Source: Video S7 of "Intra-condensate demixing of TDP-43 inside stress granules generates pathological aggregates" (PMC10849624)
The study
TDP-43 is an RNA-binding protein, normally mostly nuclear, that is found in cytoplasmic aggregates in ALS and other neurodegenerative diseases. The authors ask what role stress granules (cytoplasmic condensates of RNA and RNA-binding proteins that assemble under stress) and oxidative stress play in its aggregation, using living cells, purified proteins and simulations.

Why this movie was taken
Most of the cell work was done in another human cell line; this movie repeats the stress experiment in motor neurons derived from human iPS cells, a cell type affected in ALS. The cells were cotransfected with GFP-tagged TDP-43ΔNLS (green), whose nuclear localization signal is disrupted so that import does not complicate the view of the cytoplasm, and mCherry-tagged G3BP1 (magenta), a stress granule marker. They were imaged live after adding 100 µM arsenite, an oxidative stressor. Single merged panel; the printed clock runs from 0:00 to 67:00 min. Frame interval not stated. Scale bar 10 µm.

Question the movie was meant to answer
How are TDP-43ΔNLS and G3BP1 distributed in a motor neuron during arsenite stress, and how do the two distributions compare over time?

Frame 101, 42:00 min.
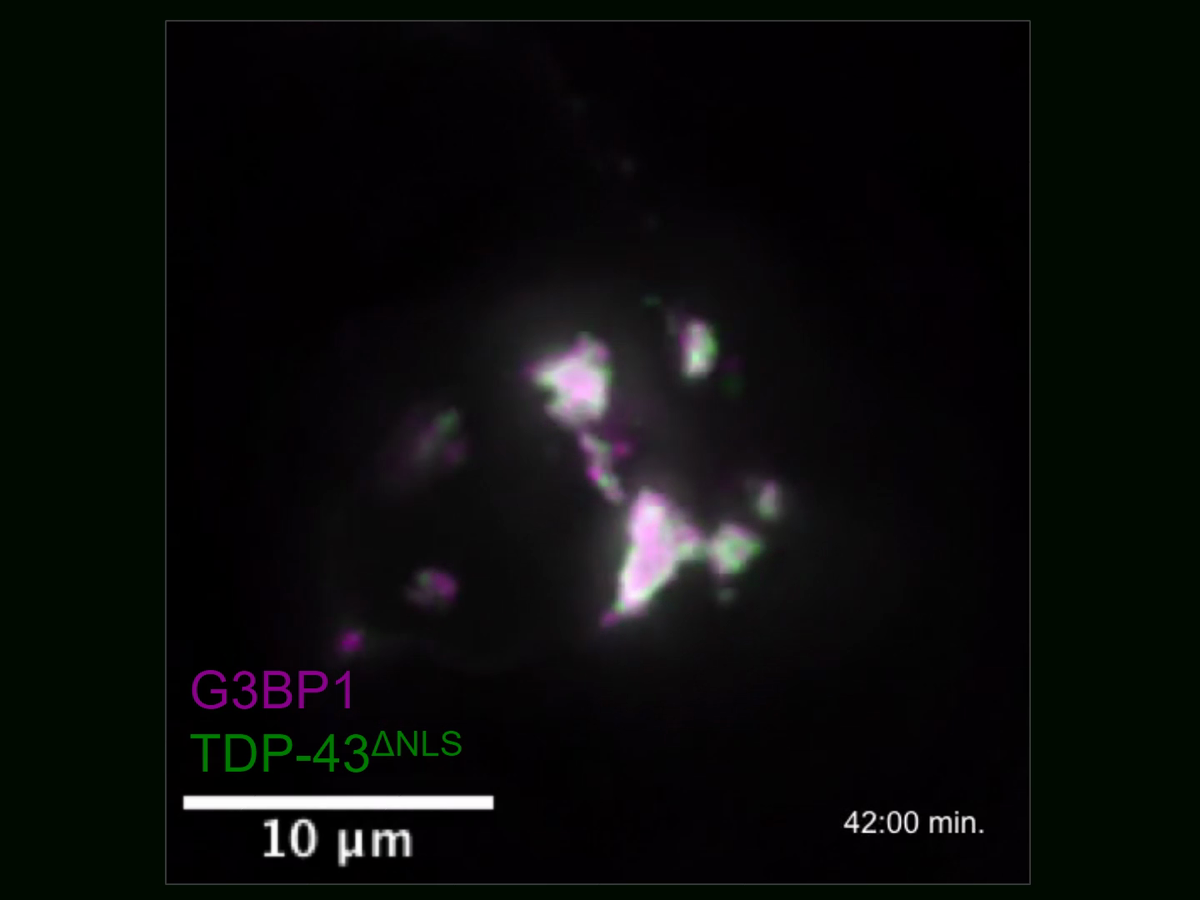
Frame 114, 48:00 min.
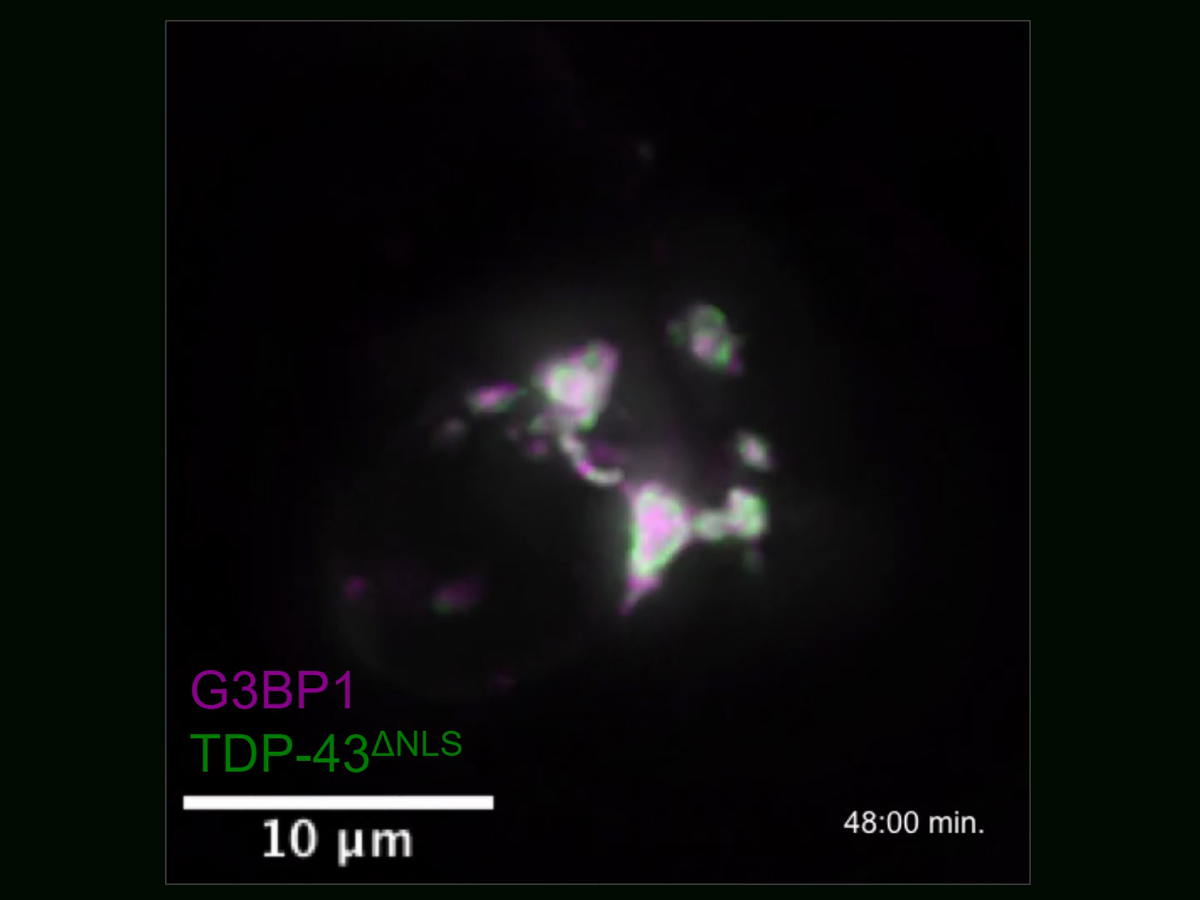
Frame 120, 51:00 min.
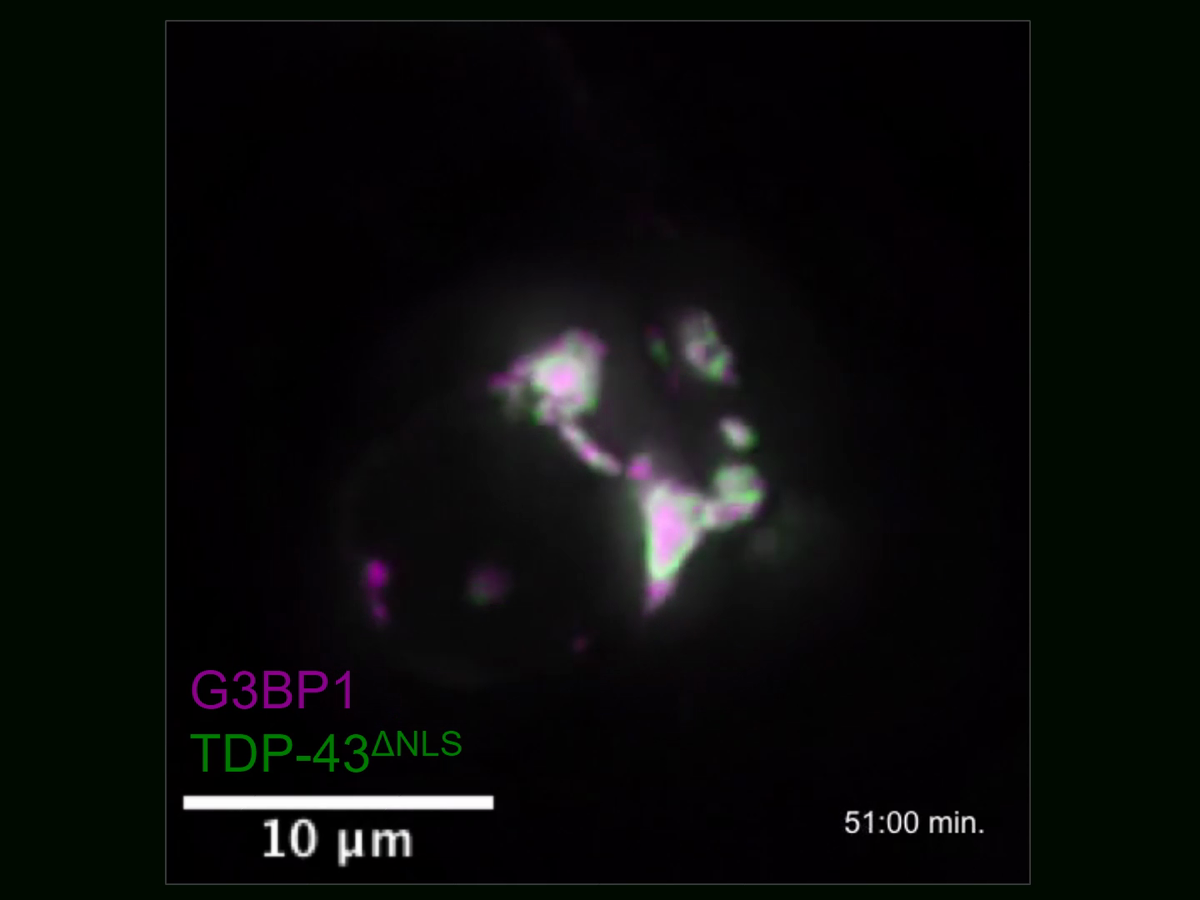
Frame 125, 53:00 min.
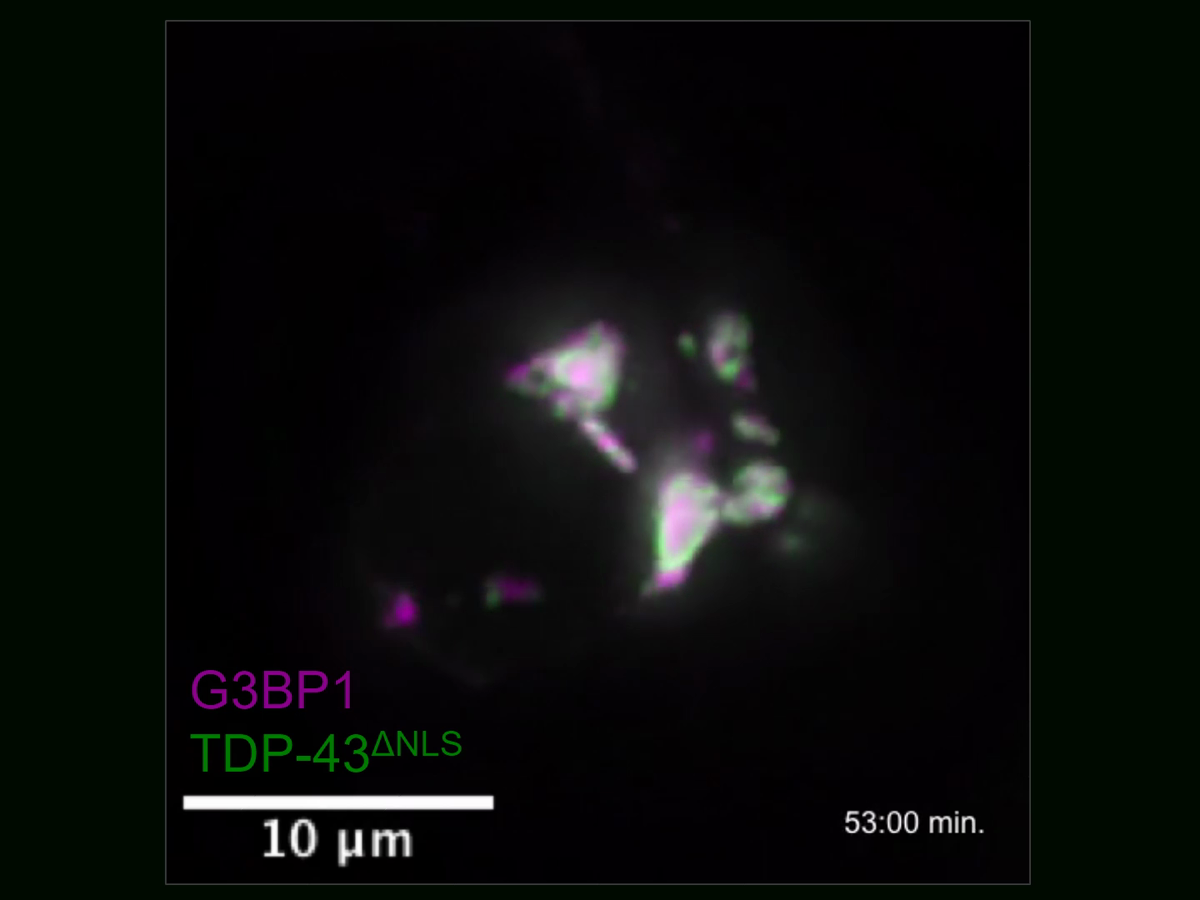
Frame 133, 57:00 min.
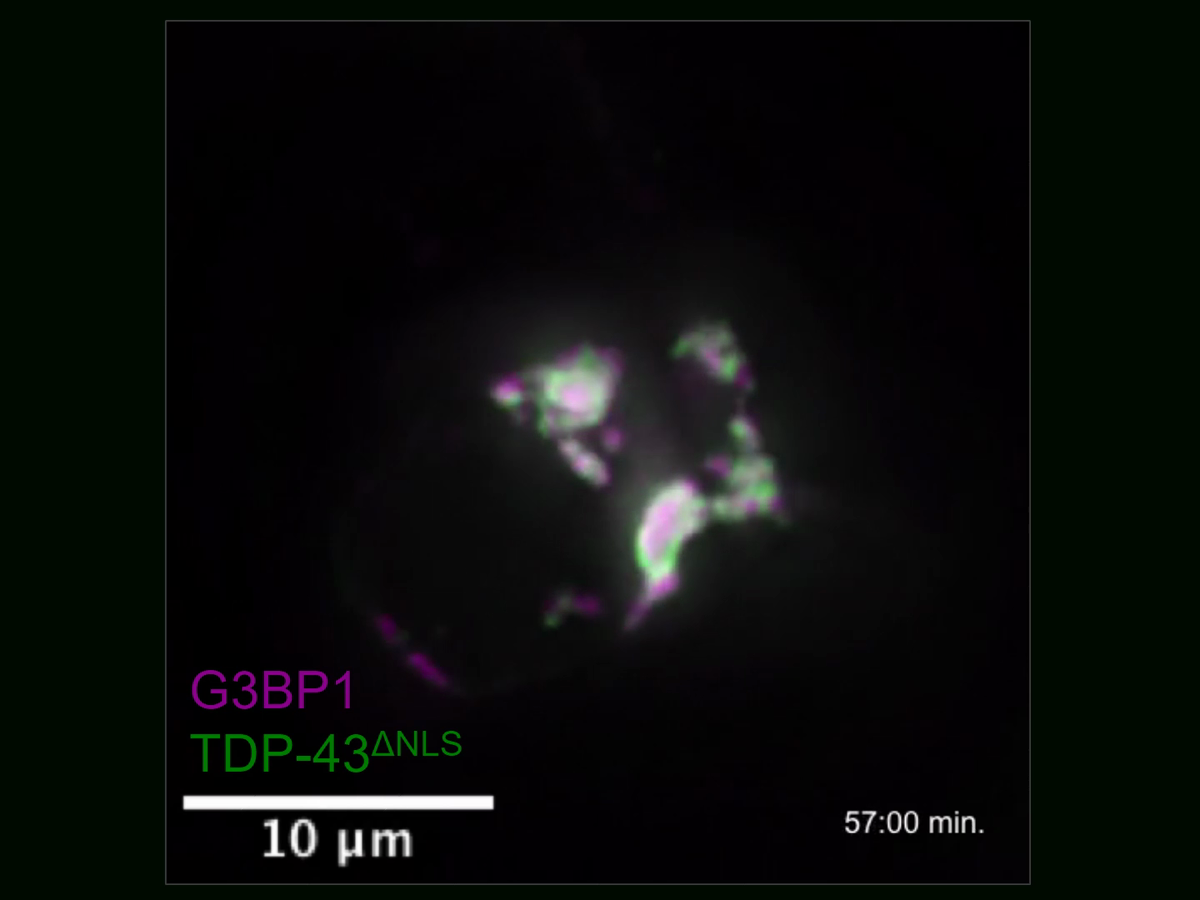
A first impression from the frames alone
TDP-43ΔNLS forms a rim around a G3BP1-rich core in the largest stress granules. Seen: G3BP1 peaks inside both bodies while TDP-43ΔNLS is about a tenth lower there than at the edge. The pattern is clear in the three-armed body at 51 min and in the cap at 62-67 min, after both proteins had matched closely at 20 min. Inference: the proteins partly demix, with TDP-43ΔNLS going to the outside instead of forming only internal spots. An outer shell would put TDP-43 in contact with cytosol, chaperones and other granules. One alternative the notes did not consider is energy transfer: GFP close to dense mCherry could be dimmed by FRET, which alone could give a dip of this size in a G3BP1-rich core without any demixing.

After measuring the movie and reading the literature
TDP-43 gathers near stress granule edges
In one stressed human motor neuron, the disease protein TDP-43 starts out well mixed in large stress granules and later becomes about 10-18% brighter near the edge than in the centre of two of them, steadily in one and on and off in the other, probably a faint view of the un-mixing the authors already describe.

The tests that would settle the cause (bleaching mCherry, fluorescence lifetime, raw separate channels, 3D imaging, untagged protein) cannot be run on this merged movie. What follows is the pattern and indirect evidence, from two granules in one motor neuron.

At 20 min the two proteins rise and fall together in the lower body, with no TDP-43 dip. Later, in the three-armed body, TDP-43 is lower in the core than near the edge at 26 of 26 time points from 42 to 67 min, by 10-15% against the brighter parts of the rim, while G3BP1 peaks in the core. The cap shows the same at 6 of 6 time points at 62-67 min. But the cap does not hold its rim: it has one at 28-38 min and little or none at 42-60 min, so only 18 of its 37 time points are rim-brighter. A shift of the optical plane or true remixing would look alike.

Energy transfer is not the likeliest cause. The dip is missing at 20 min when G3BP1 is as bright, barely changes in the three-armed body as core G3BP1 falls by a quarter, and is lost in the cap while G3BP1 stays concentrated in the core. A part contribution remains possible. Clipped and sharpened green is the more serious worry, because core green is nearly constant; the cap core falling from 184 to 162 speaks against it. Within-core correlations, once depth is removed, are negative in only 7 of 14 late values and so do not support local exclusion. The merge colours tested clean on Video S4.

In HeLa Video S3, 4 of 5 late granules are TDP-43-rich at the edge and one at the centre. In Video S5, 5 of 10 profiles are edge-rich and 4 centre-rich. In the aggregation-resistant mutant of Video S6, 18 usable profiles from about six granules have no clear central dip. Edge preference is therefore common but not universal in the granules counted.

The source paper says purified puncta orient to the periphery, shows edge dots in HeLa and draws surface patches. For motor neurons it says small puncta, and Fig 6A, apparently this cell mirrored, shows patchy green. The first reader's choice between an outer shell and internal spots is too sharp: edge-leaning patches blurred into a ring fit best. Contact with cytosol or chaperones is untested. What is new is small: a faint ring in two granules of one neuron, intermittent in one. The published journal version, Video S2, Figures 3-5 and the supplementary figure images were not opened.

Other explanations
1. GFP clipped before export, then sharpening or deconvolution overshooting at the edge: about 13%. For: near-constant core green; the 35 min cap core is almost flat; processing not described in the text I reached. Against: cap core green falls from 184 (57 min) to about 162 (64 min) while its rim rises; exported green is essentially unsaturated; S6 reaches brighter green without a rim. Needs raw data; not run.
2. FRET to dense mCherry as the main cause: about 9%. Against: no dip at 20 min with G3BP1 display 237; in the three-armed body core G3BP1 falls 234 to 173 (51 to 67 min) with core/rim green about unchanged (0.94, 0.92); in the cap at 42-60 min the G3BP1 core/rim ratio is 1.19-1.33 with no consistent green dip, against 1.22-1.27 with a 13% dip at 63-67 min; S6 keeps green highest in G3BP1-rich cores. These are indirect; the acceptor-bleach test was not possible and a part contribution is not excluded.
3. Focus, blur or colour shift: about 6%. Blur alone does not give an all-round central dip, and a sideways shift gives a crescent. A moving plane could explain the cap's on-off rim.
4. Merge colour crosstalk: about 2%. In Video S4 merge green matches the green panel within a few units for most bins up to magenta about 200 (larger offsets, up to about 15, where magenta is low); not calibrated to 255.

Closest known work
PMC10849624 (source, opened) is the nearest: same demixing, edge preference stated for purified granules and visible in HeLa Fig 1B. What is left as new: a faint edge ring in two granules of one motor neuron, and its coming and going in one of them.
PMC13738541 (passages read): repeats arsenite-driven TDP-43 demixing in HeLa with line profiles; no rim in the passages read.
PMC13336076 (passages read): TDP-43/G3BP1 condensates in vitro; no shell in the passages read. It cites the published source (Cell 2025, PMC12303766), not opened.
PMC12688062 (search abstract only): TDP-43 multiphase condensates with an Hsp70 core, in RNA-free TDP-43; different core and compartment.
PMC9485239 (search abstract only): TDP-43 mobility and STED under stress; no shell in the part shown.

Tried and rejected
Clipping of exported green: fewer than 12 pixels at or above 250 in any sampled frame; red and blue clip in some. Merge crosstalk: not found in Video S4. Pixel correlation within cores after removing depth: inconsistent (-0.84 to +0.66 over all frames), counted against, not for. Texture as a clipping test: not decisive. Frames 156-173 repeat the 67 min image and were not counted. First reorientation to Fig 6A was wrong; a plain transpose matches by eye. Low-expression control S1 was not measured because the output was cut.

